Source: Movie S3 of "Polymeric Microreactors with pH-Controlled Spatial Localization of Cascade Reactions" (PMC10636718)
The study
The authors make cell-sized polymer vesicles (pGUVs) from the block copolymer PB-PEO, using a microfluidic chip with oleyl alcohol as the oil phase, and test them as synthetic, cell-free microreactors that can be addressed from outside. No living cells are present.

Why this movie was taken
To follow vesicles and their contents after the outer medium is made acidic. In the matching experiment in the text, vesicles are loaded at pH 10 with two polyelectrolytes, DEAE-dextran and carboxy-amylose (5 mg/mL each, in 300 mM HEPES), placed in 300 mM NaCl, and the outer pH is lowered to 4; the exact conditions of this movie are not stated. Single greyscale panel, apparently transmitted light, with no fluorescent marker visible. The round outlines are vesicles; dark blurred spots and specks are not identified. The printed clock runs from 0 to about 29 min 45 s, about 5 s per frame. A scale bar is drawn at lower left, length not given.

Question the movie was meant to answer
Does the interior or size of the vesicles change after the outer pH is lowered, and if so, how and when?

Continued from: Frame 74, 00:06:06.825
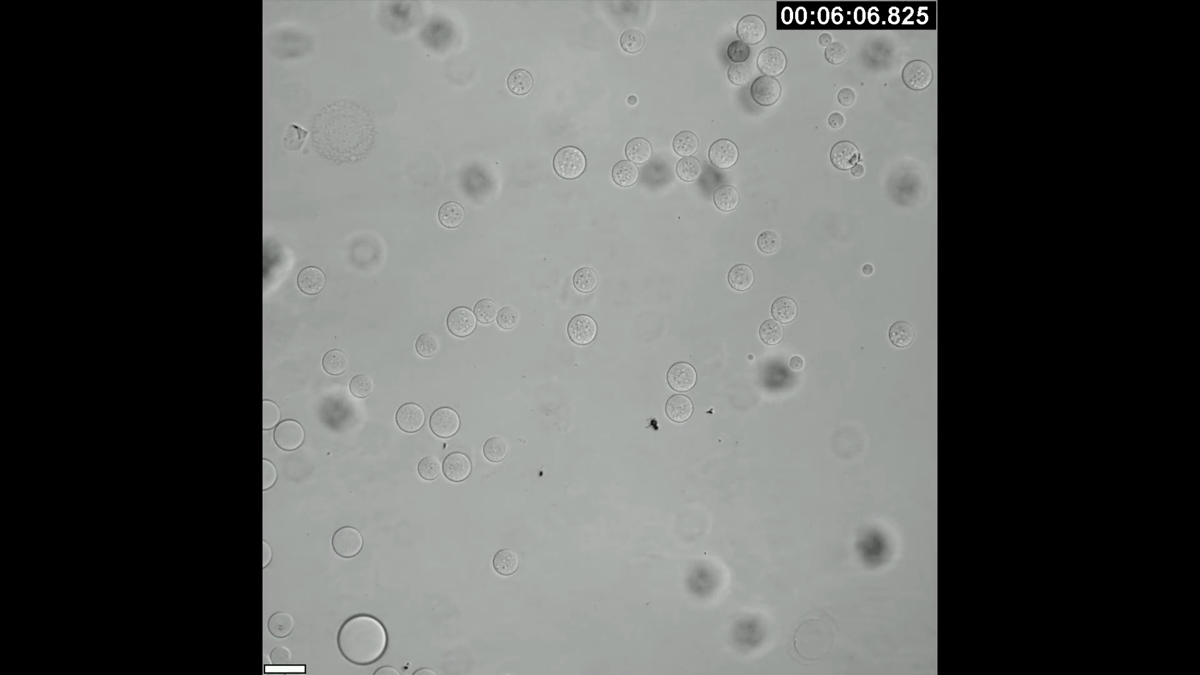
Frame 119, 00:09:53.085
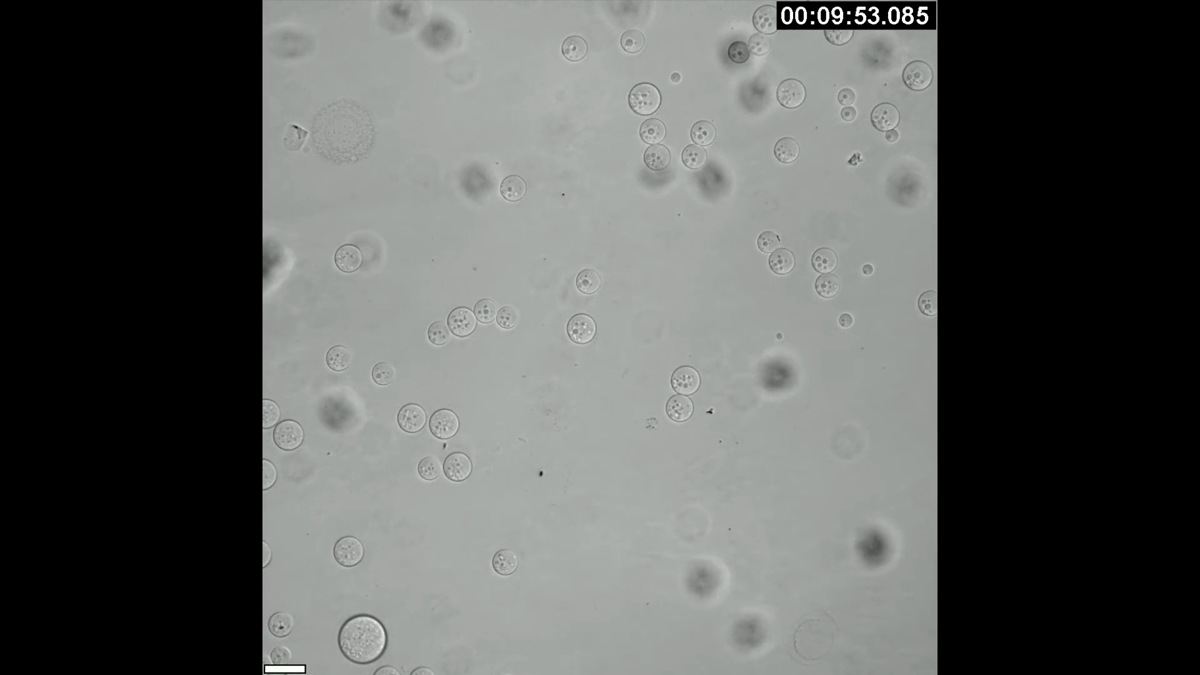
The late vesicles now condense too, while the early ones coarsen. The mid-sized vesicle above the largest one is clearly speckled by about 6:47. The largest gains faint grains at about 7:10 and is plainly grainy by 7:50, so their lag was a delay rather than a lack of polymer or a membrane impermeable to acid. The largest has more buffer to titrate per membrane area, but its smaller neighbour was late too, so uneven acid arrival probably contributes.

In central vesicles, many small droplets have given way to a few large, round ones. This fits liquid coacervates merging as they meet, though ripening could contribute and single fusions are not resolved. The droplets persist, so these lumens probably remain within the pH window where both polymers are charged. Water loss continues but slows: shells are now 6–8.5% narrower than at the start, about a fifth of their volume.

A third settled vesicle in the lower cluster, already speckled, disappears between about 6:32 and 6:37. It leaves a small granular residue where its droplets lay, so it probably burst and spilled its condensate. The dark clump beside the lower central pair fades to a granular residue by about 8:20, perhaps dissolving; its identity is unknown.

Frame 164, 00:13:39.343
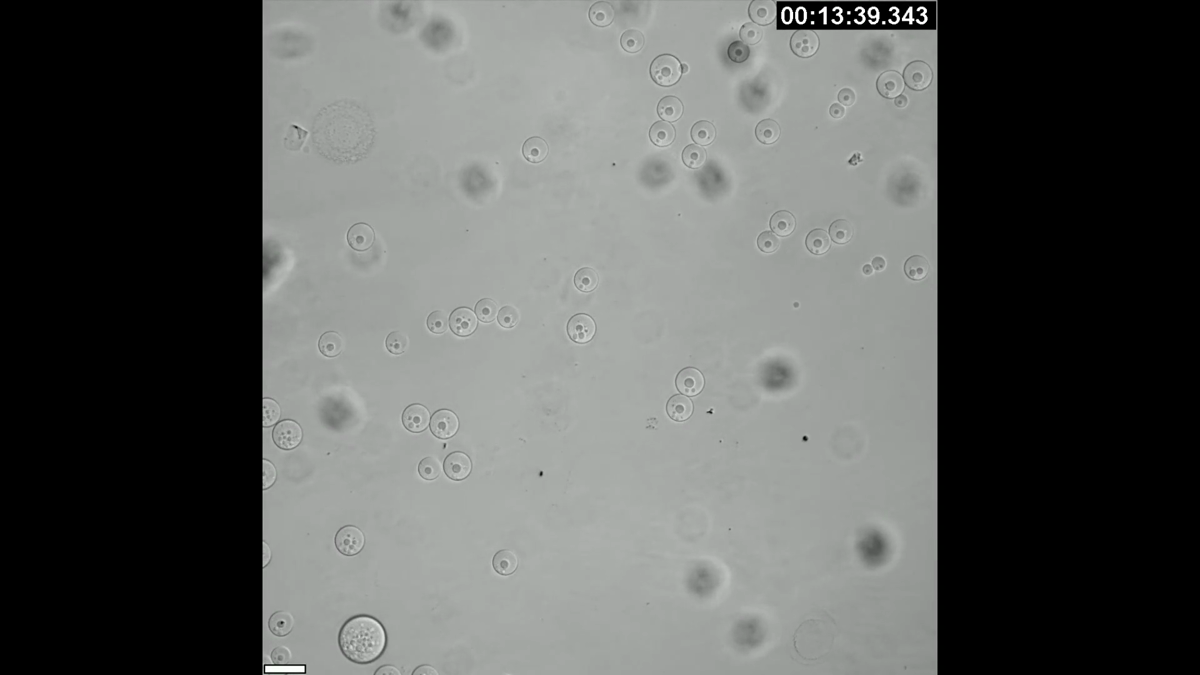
The coacervates are merging toward one large droplet per vesicle. Many lumens that held several droplets at 9:53 now hold a single round one, sometimes with one or two small companions, in otherwise clear fluid. In one upper-right vesicle, several droplets become one dominant droplet between about 11:38 and 12:23. So abrupt a step favours liquid coalescence over slow ripening, strengthening the earlier reading. The droplets tend to collect near the middle of each outline, as expected if dense coacervate sinks to the vesicle floor, where the curved membrane brings droplets together.

The late starters lag: the largest vesicle has gone from grainy to many distinct droplets, and the one above it still holds several. Shrinkage has nearly ended, with about 1% more lost from the largest diameter and half a percent or less from most others, so the vesicles are close to osmotic balance. The droplets persist, which suggests that the polymers remain inside, within their pH window.

Some loose vesicles pivot around a neighbour while staying in contact, so weak, mobile adhesion is possible, but their membranes remain separate. No further burst is evident.

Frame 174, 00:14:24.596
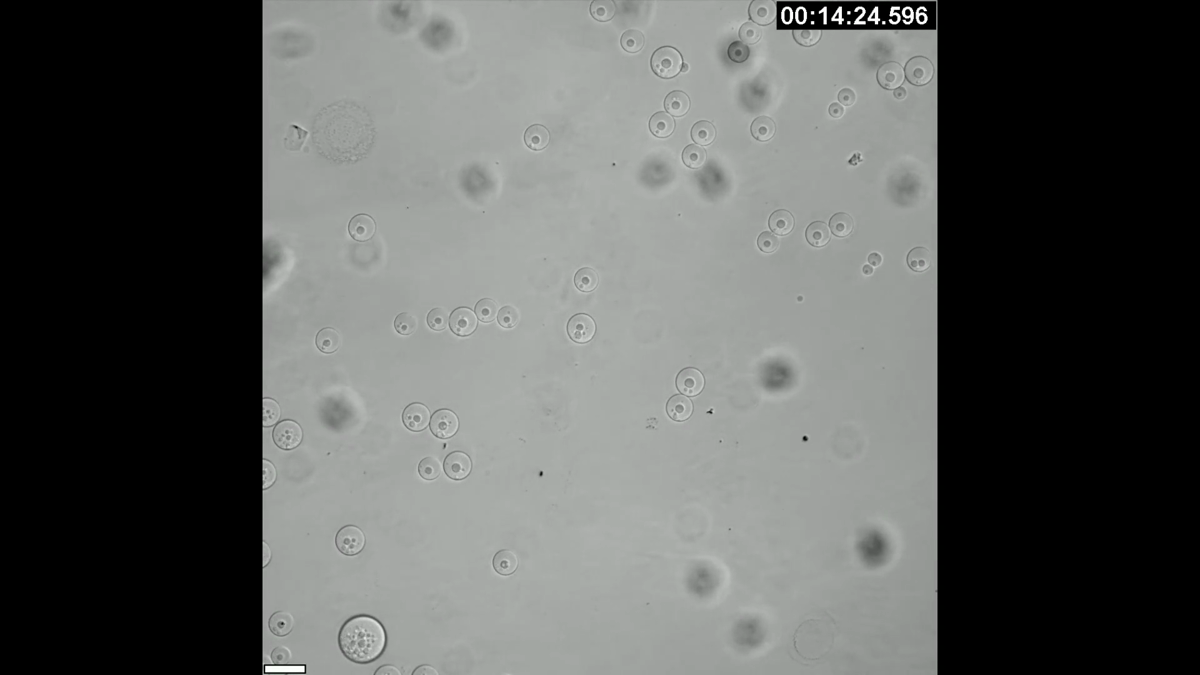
The coacervates keep merging, and one vesicle now shows how fast the step can be. The largest member of the row left of centre holds several separate droplets at 13:39, but one dominant droplet with small companions about 10 s later, and that arrangement persists to 14:24. Slow ripening would not normally finish so quickly, so liquid droplets have probably fused after coming into contact, although the fusion itself is not resolved.

The late vesicles follow the same course. The one above the largest goes from about half a dozen droplets to roughly three bigger ones, while the largest vesicle's droplets grow and gather toward the middle of its outline, probably where the curved floor collects them. It still lags, presumably because its many droplets must travel farther to meet.

Steady diameters and intact outlines give no sign of marked water loss or bursting. Loose vesicles keep drifting; one small shell approaches the row without joining it.

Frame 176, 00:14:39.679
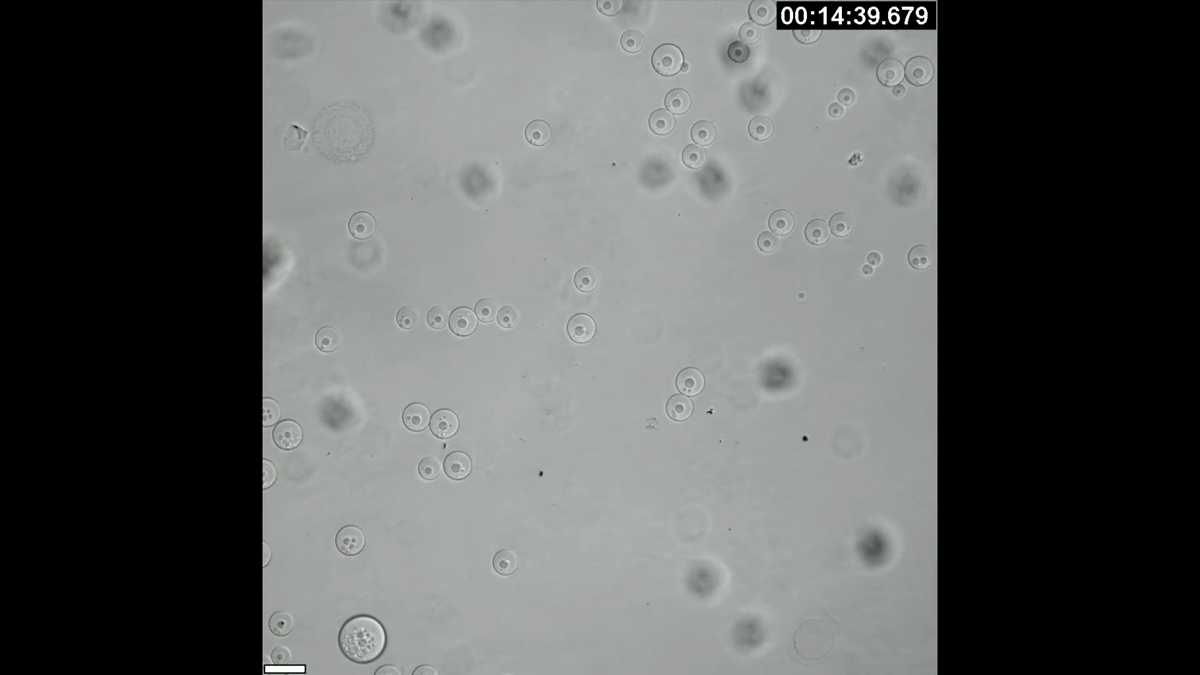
The coacervates are still merging, and several vesicles make the step within about 10 s. The larger shell of the central pair has a cluster of separate droplets at 14:24, but one dominant droplet with a small companion by 14:34, and it keeps that form at 14:39. In the same 10 s, the left vesicle of the touching pair below the row loses its second large droplet while its main one grows. The largest row vesicle then loses its biggest remaining companion between 14:34 and 14:39. Such quick changes, inside shells that barely move, again favour fusion of touching liquid droplets over slow ripening, although the contacts are not resolved. They suggest that droplets wait much longer to meet than they take to fuse.

The late vesicle above the largest still holds its tight group of droplets, and the largest keeps many near its middle. Close neighbours in projection may not yet be touching, or their surfaces may resist fusion.

Diameters hold over this interval and no vesicle bursts. Loose shells continue to drift slowly.

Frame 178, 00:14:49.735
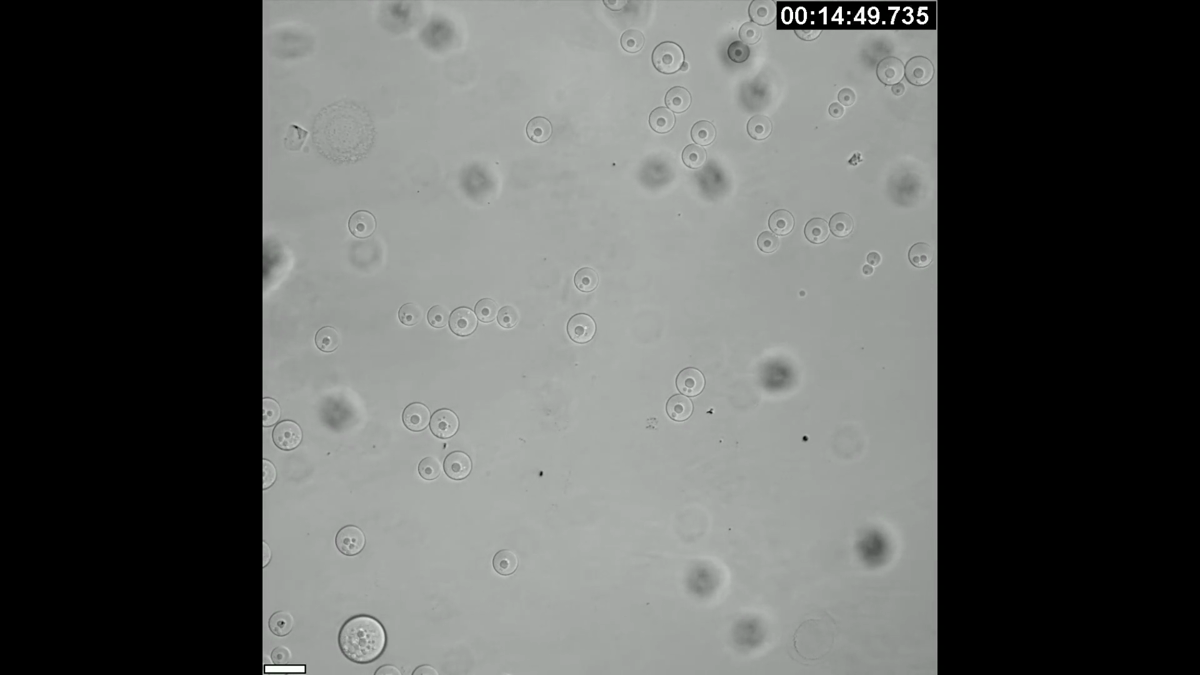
The coacervates change little over these 10 s, so the vesicles are back to waiting between encounters. The single droplet in the larger central shell persists, as does the one in the largest member of the row, which supports lasting mergers rather than chance overlap of droplets.

One further step is possible. In the left vesicle of the touching pair below the row, the small droplets beside the main one are no longer distinct. They may have fused with it, lowering the total interfacial area, but they could also have moved above or below it. The shell just left of the row also shows its droplets in a new arrangement as it drifts closer without touching, so slight rotation or internal movement may explain that change.

The vesicle above the largest keeps its tight cluster of about three droplets, and the largest still holds many. Close droplets can therefore stay separate, at least in projection. Diameters hold and no vesicle bursts.

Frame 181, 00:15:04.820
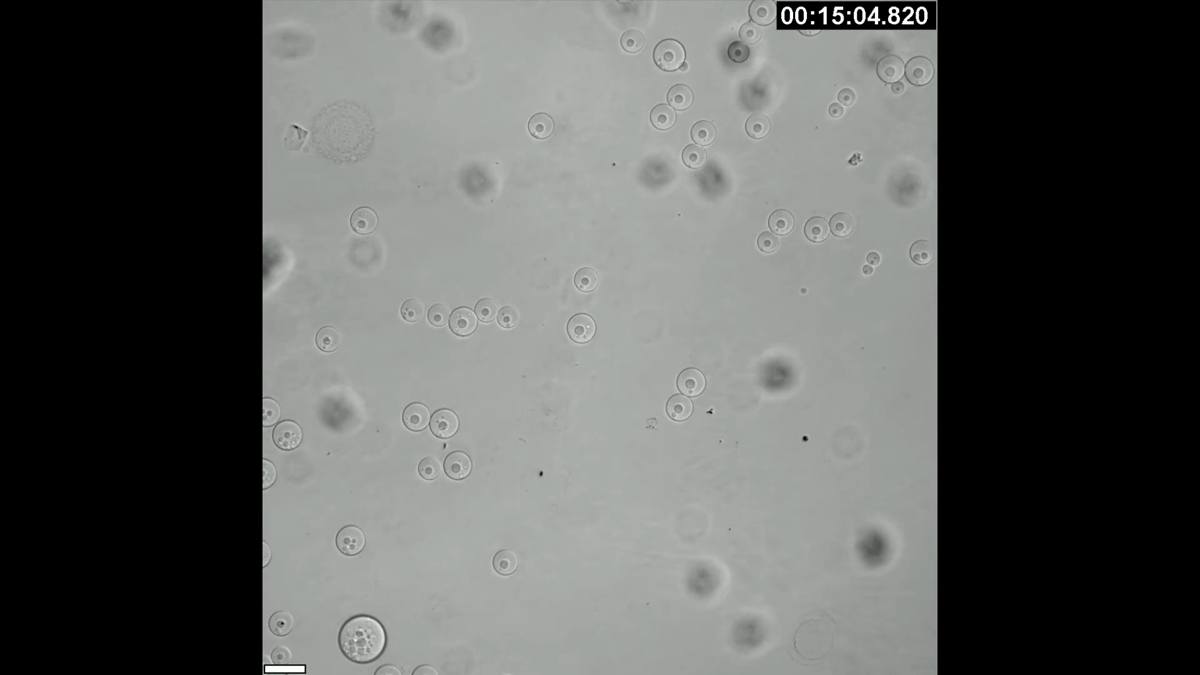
One small vesicle probably completes another coacervate merger. In the row left of centre, the vesicle just left of the largest member holds a main droplet with a smaller companion at 14:49 and 14:54, but only one round droplet by 15:04. The shell barely moves, so liquid fusion is the likeliest reading, which would reduce the interfacial area. The contact itself is not resolved, and the companion could be hidden above or below the main droplet.

The left vesicle of the touching pair still shows small specks beside its main droplet, so the possible fusion suggested there at 14:49 is now less likely, at least as a complete one.

The late vesicle above the largest keeps about three closely spaced droplets, and the largest still holds many near its middle, so they have not caught up. Diameters hold and no vesicle bursts. The loose shell nears the row's end without clearly touching it, carried by the continuing weak flow.

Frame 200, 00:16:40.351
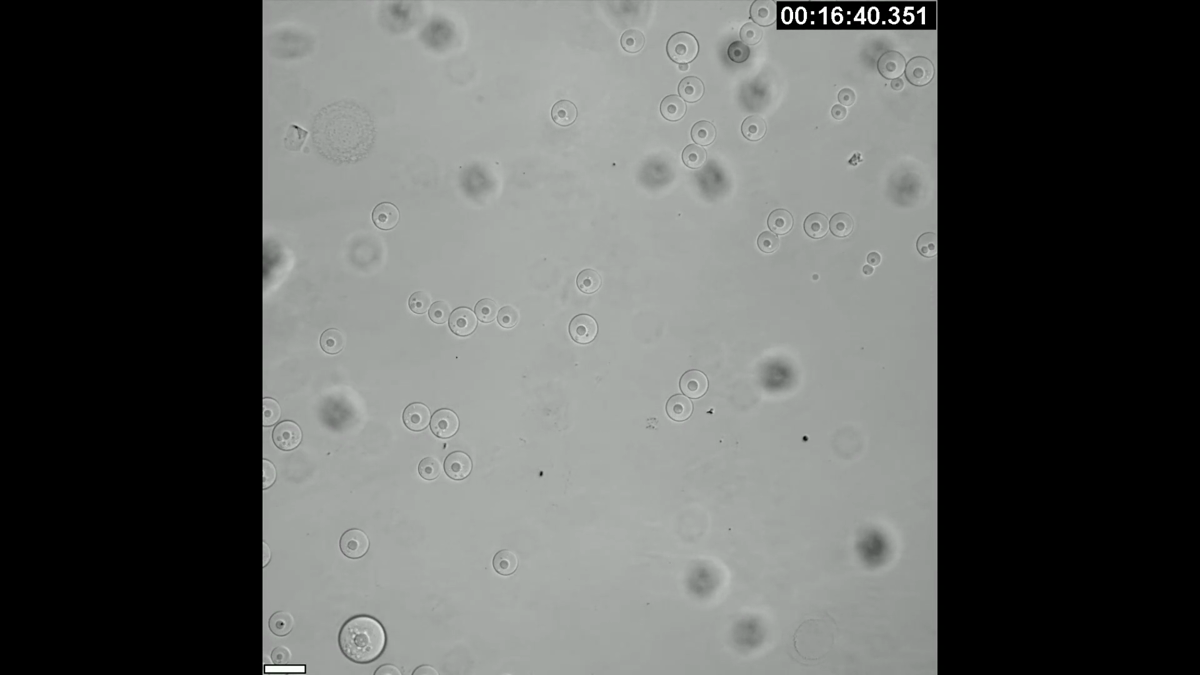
The late vesicle above the largest has now caught up: its coacervates have merged into one. It keeps a tight cluster of three to four droplets until 16:10, then holds a single larger one by 16:25, which persists. After such a long delay at close range, so quick a step suggests that draining the fluid film between droplets, or bringing them into true contact, limits the rate. One fusion may then pull in the rest, though the contacts are not resolved.

A multi-droplet vesicle near the left edge takes a similar step by about 16:10, leaving a main droplet with small companions. The largest now holds fewer distinct droplets, gathered around a bigger central one, but is still unfinished.

The loose shell now appears to touch the row's end, with its outline still separate. Diameters hold and no vesicle bursts, so the polymers remain condensed without visible water loss.

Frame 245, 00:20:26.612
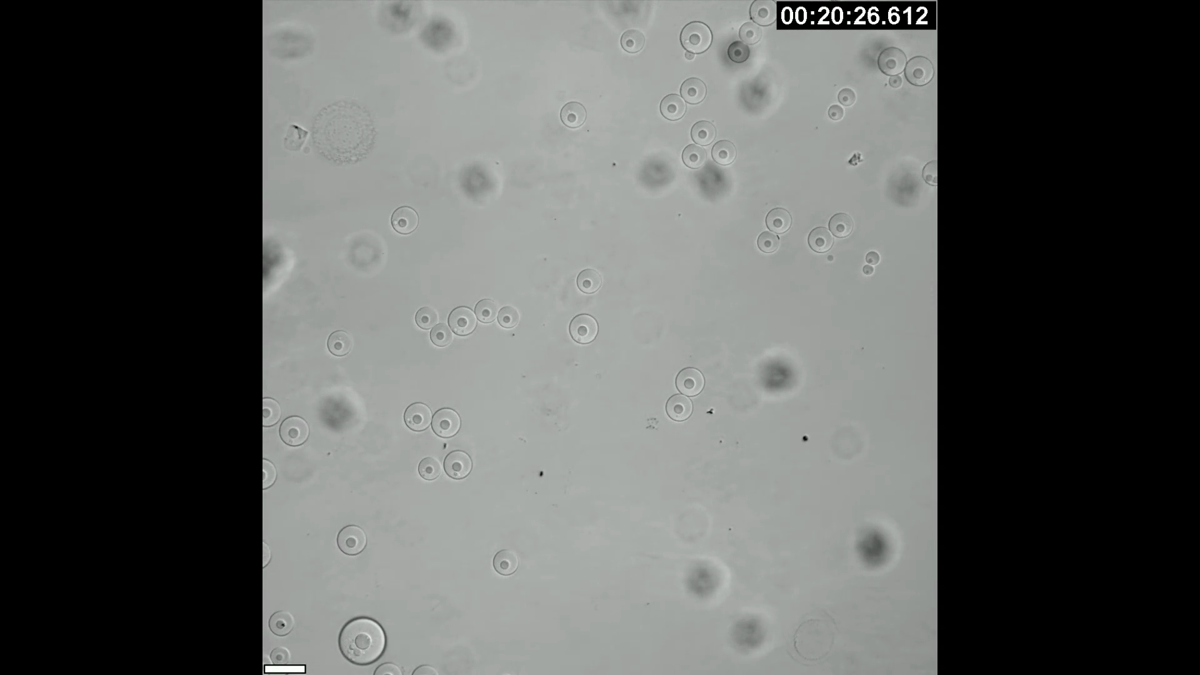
The coacervates are nearly at their endpoint, and the largest vesicle is catching up. Its many droplets dwindle over several minutes, leaving one big, round droplet with a few small ones at its side. Several smaller vesicles, including the one near the left edge, lose most visible companions too. Fusion probably dominates, though ripening could remove the tiniest droplets.

Contact in projection still does not guarantee fusion: a vesicle at the right edge keeps two droplets side by side from 16:40 until at least 19:41. This supports a slow step before merging, probably film drainage or a small gap between droplets.

Outside, shell contacts remain weak and mobile. The two left shells of the row and one right-hand vesicle pivot around their neighbours, and a small upper-right pair separates, then comes back close. Loose vesicles no longer share one direction, so a single uniform flow is too simple. Diameters hold and no burst is evident, so the polymers remain condensed without visible water loss.

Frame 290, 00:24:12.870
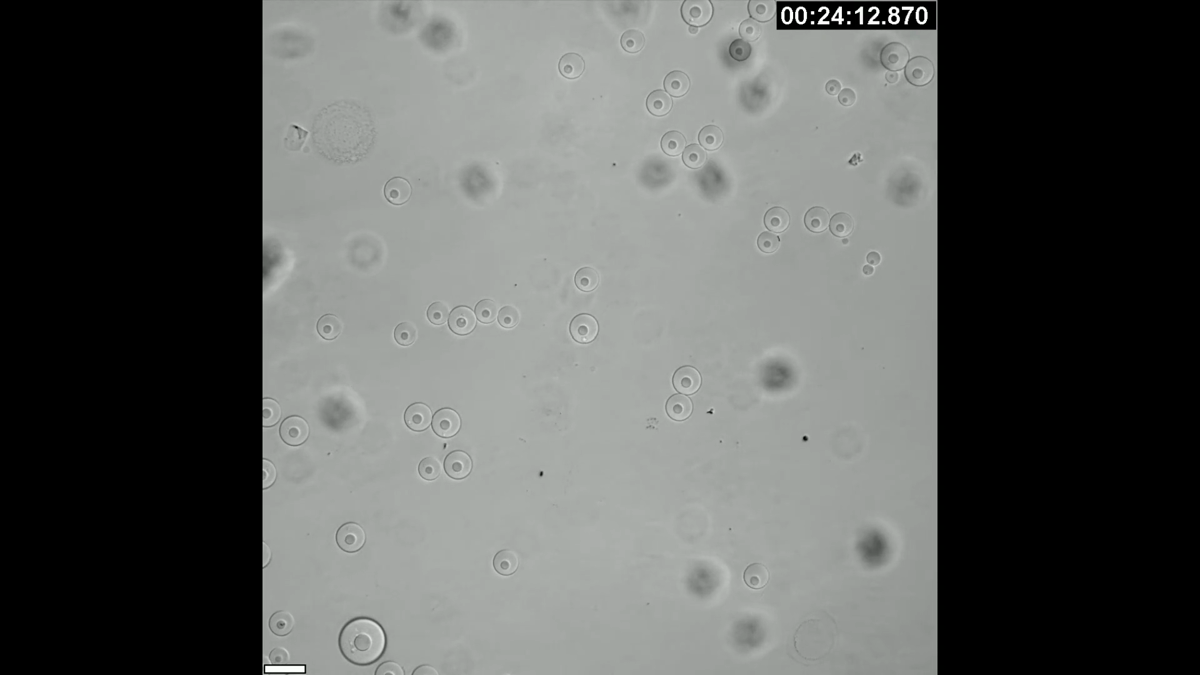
The condensed state is holding: nearly every traceable vesicle keeps its large coacervate, without dissolution or new graininess, so the lumens probably remain within the pH window where the polymers bind. The largest vesicle still keeps a few tiny droplets beside its main one, and a central vesicle retains a small body near its rim, so the last material merges slowly, presumably because encounters are rare. The two-droplet vesicle drifts out at the right edge by about 22:12, leaving its outcome unknown.

Most change is now between shells. The left end of the row swings out and detaches by about 23:37, intact and round, direct evidence that contact is reversible. In the upper trio, one vesicle pivots down around its neighbour and back up; its brief darkening comes from passing over an out-of-focus body, not from its contents. These bonds are probably weak enough for shells to roll or slide under flow. Diameters hold and no burst is evident.

